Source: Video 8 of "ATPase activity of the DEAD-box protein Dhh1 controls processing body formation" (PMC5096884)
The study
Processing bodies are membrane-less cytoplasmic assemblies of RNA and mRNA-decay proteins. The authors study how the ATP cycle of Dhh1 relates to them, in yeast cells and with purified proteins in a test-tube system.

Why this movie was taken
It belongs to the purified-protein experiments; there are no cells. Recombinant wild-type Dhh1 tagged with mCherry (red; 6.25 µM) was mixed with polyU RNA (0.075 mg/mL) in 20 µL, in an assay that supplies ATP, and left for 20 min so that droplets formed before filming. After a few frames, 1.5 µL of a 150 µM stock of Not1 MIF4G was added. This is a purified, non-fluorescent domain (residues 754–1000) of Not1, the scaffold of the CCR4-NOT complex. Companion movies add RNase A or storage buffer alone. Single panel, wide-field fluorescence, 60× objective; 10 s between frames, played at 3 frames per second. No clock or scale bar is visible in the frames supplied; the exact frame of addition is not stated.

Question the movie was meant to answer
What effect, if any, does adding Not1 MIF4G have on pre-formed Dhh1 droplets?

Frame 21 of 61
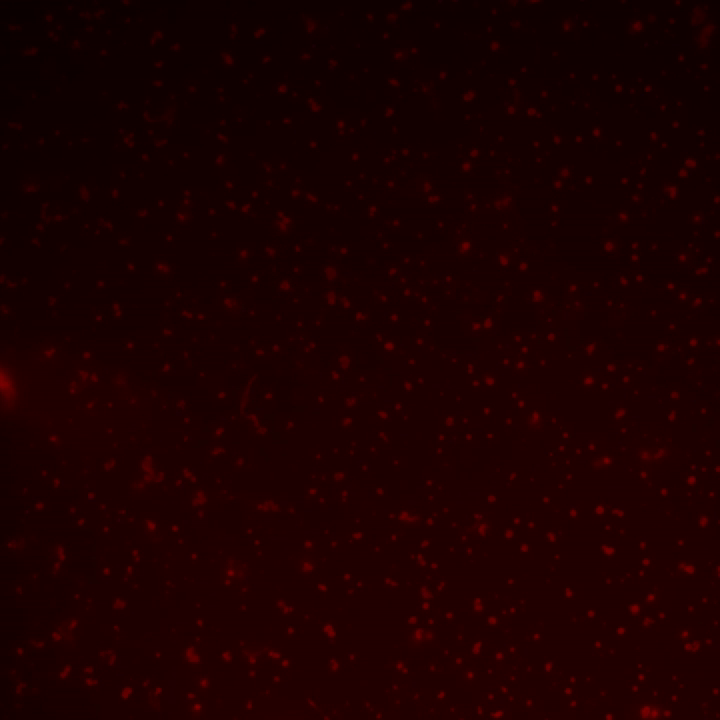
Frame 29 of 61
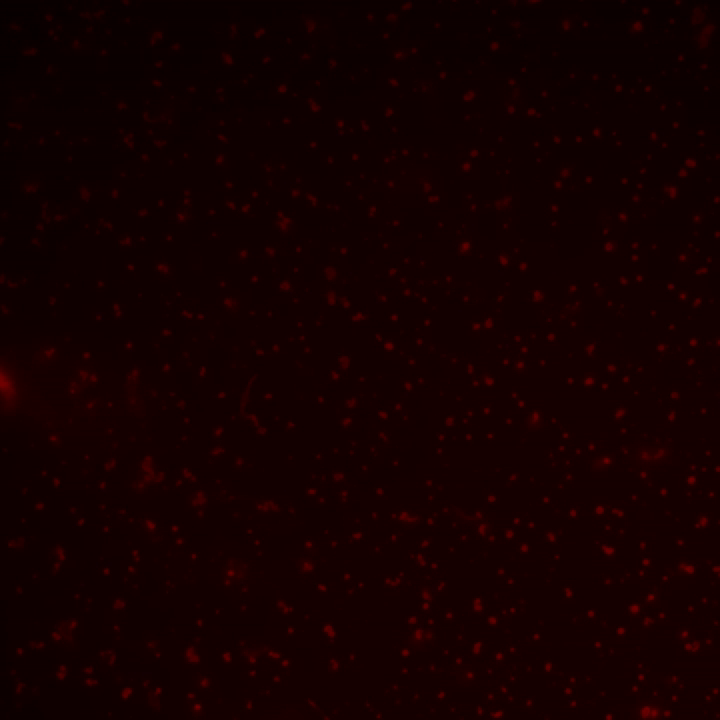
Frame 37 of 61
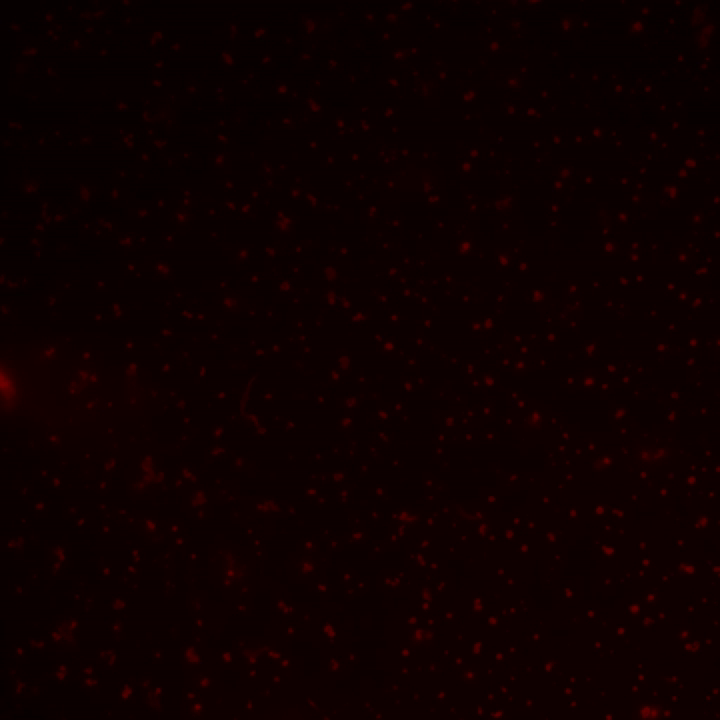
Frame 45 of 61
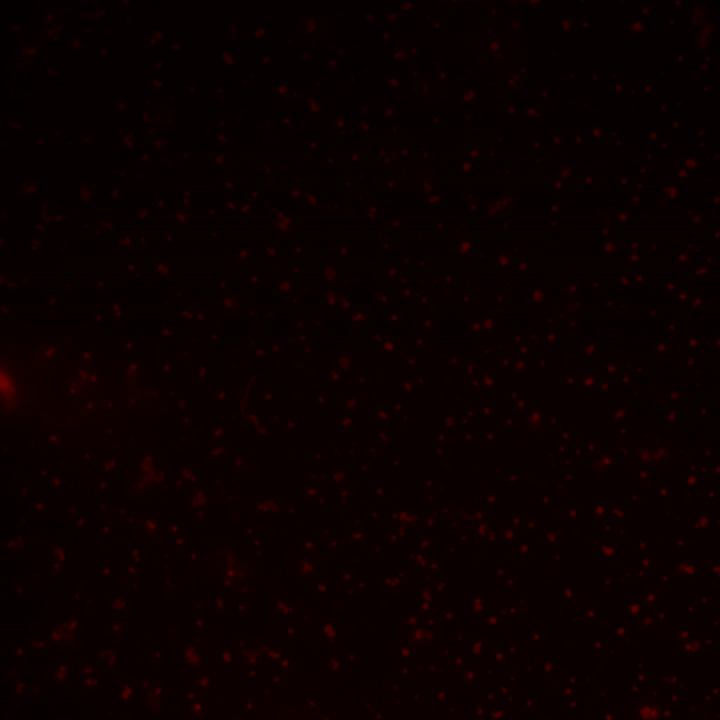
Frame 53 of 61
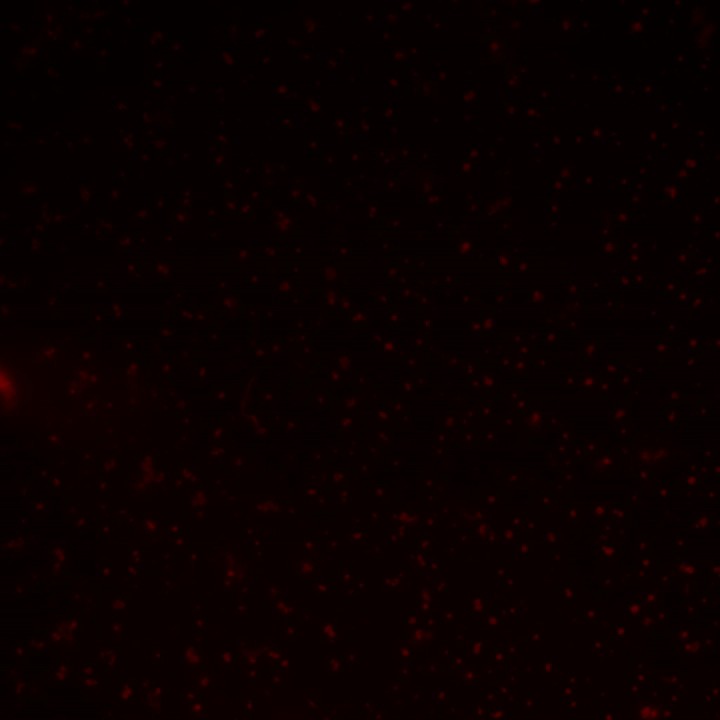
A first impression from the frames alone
The freed Dhh1 haze disappears more completely than simple upward spreading readily explains. Frames and notes: total fluorescence is nearly kept during the collapse (frames 5-7), then the haze falls to near background by about frame 45, fastest around frames 21-37, while the left-edge body keeps its signal. Established: wide-field imaging does not section, so a laterally even layer keeps contributing light when it moves modestly out of focus; only large distances, beyond the lit field, lose it. Inference: diffusion over a few minutes may be too short, so bulk convection, sideways flow, loss to walls or the air interface, re-condensation outside the field, or bleaching of the soluble pool alone may be needed. Where most of the Dhh1 ends up is not shown.

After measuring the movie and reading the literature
Glow of freed Dhh1 fades, destination unknown
After Not1 dissolves droplets lying on the glass, the red glow of freed Dhh1 fades over several minutes; a weaker rise and fall also follows RNase and plain buffer, so mixing into the rest of the drop is the likeliest cause, but where the protein goes was never measured.

What is untested comes first: no z-stack, tracer, soluble calibration or second Not1 movie is available, so where freed Dhh1 goes, and what carries it, cannot be shown.

The fading itself is real. In the single Not1 movie, droplets on the glass become an even haze with little loss of signal (44.6 to 39.9 by frame 7), and background then falls from 36.9 to 6.5 by frame 61, without clipping. Loss is fast, slow, then fast again near frame 25.

A haze that rises and fades is not special to Not1: it occurs in 3 of 3 additions, including buffer (17.8, 28.3, 12.0) and RNase A (18.0, 33.3, 15.8), and in 0 of 1 movie without addition. Buffer is not inert here: above-background droplet signal drops from 36.6 to 16.6 on addition, though droplets remain. Adding liquid thus releases or disturbs protein by itself.

My best explanation, about 60%, is geometry and mixing: settled droplets concentrate Dhh1 beside the objective, and once dissolved it is diluted into the drop. End haze is 7-15% of the original signal, overlapping a rough 4-11% for an assumed 2 mm well-mixed drop. Published soluble Dhh1 panels look dark or dim (by eye).

Results against this: Not1 haze ends at 0.45 of its pre-addition background, whereas released protein should raise it. Glare correction narrows this (9.5 to 6.0) but does not remove it; the correction itself fails in RNase. Background also ends lower in RNase (0.89) and buffer (0.68). Removal to walls, the air surface or elsewhere therefore stays open at about 20%.

The first reader's doubt about simple spreading is partly supported. Diffusion fits both controls but not Not1, even on a wider grid, some of whose fits reach its edge. Not1 clearing starts at lower left (ratio 0.64; controls 0.91-1.03 over the same frames), and a bright body and fragments move. This suggests liquid flow in 1 of 1 Not1 movie; its cause, pipetting, dense glycerol buffer or dissolution, is unknown.

Bleaching is unlikely but not excluded: one edge body lost 3%, remnants 27%.

The source paper shows the fade in Figure 6C and discusses only dissolution. Dhh1 papers opened do not treat it in passages read. The practical lesson: a dark late field reports what remains near the glass, and does not measure Dhh1 in the drop.

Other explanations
Real removal from the lit volume (walls, air surface, re-condensation elsewhere, sideways export): about 20%; favoured by end haze below pre-addition background, no direct evidence. Diffusion alone: about 8%; adequate for 2 of 2 controls, fails the one Not1 movie. Bleaching of the soluble pool: about 4%; flat pre-addition signal and -3% in one body, but that body is at the dim field edge, and remnants lost 27%, which bleaching could partly explain. Display black level exaggerating the fraction lost: about 4%; no clipping, offset unknown. Re-condensation within the field: about 3%; above-background signal rises only 2.8 to 4.0, then falls. Focus loss: about 1%; sharpness and position stable.

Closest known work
Nearest: PMC5096884 (source, opened): same experiment; Fig. 6C shows the fade. What is left: numbers for its two-phase, lopsided course and its presence in buffer and RNase controls. PMC6366900 (opened, passages): same Dhh1 system, Not1 dissolves Pat1-Dhh1 condensates, droplets spun down before imaging; no haze kinetics in passages read. PMC9156751 (opened, passages): Dhh1 droplets dissolved by RNase A and Not1, soluble fraction measured after centrifugation; no haze transport in passages read. PMC12107180 (opened, passages): MEX-5 dissolves PGL-3/RNA condensates, dilute phase measured in closed microfluidic compartments. PMC11082165 (opened, passages): dissolution-favouring gradients move BSA droplets; concerns condensates, not dissolved protein. Searches found no paper on this fading.

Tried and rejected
Duplicate frames, focus loss, clipping, local re-condensation: not supported. Bleaching as main cause: unlikely, not fully excluded. Diffusion and enhanced-diffusion models for Not1: poor fits even on the wider grid. Glare-corrected background before against after: came out against simple dilution, but the method fails in RNase. Flat-field with RNase late frames left corner structure in controls, so each movie was normalised to its own frame 10. Half-time plane slopes occur in 3 of 3 additions, so are not evidence of Not1-specific flow; at frame 34 the buffer movie also varies by corner (0.54-0.68 of frame 10; Not1 0.31-0.48, RNase 0.54-0.58). Late BL/TR ratios (frame 45 on) go above 1 with offset 3 in all three and were not used.

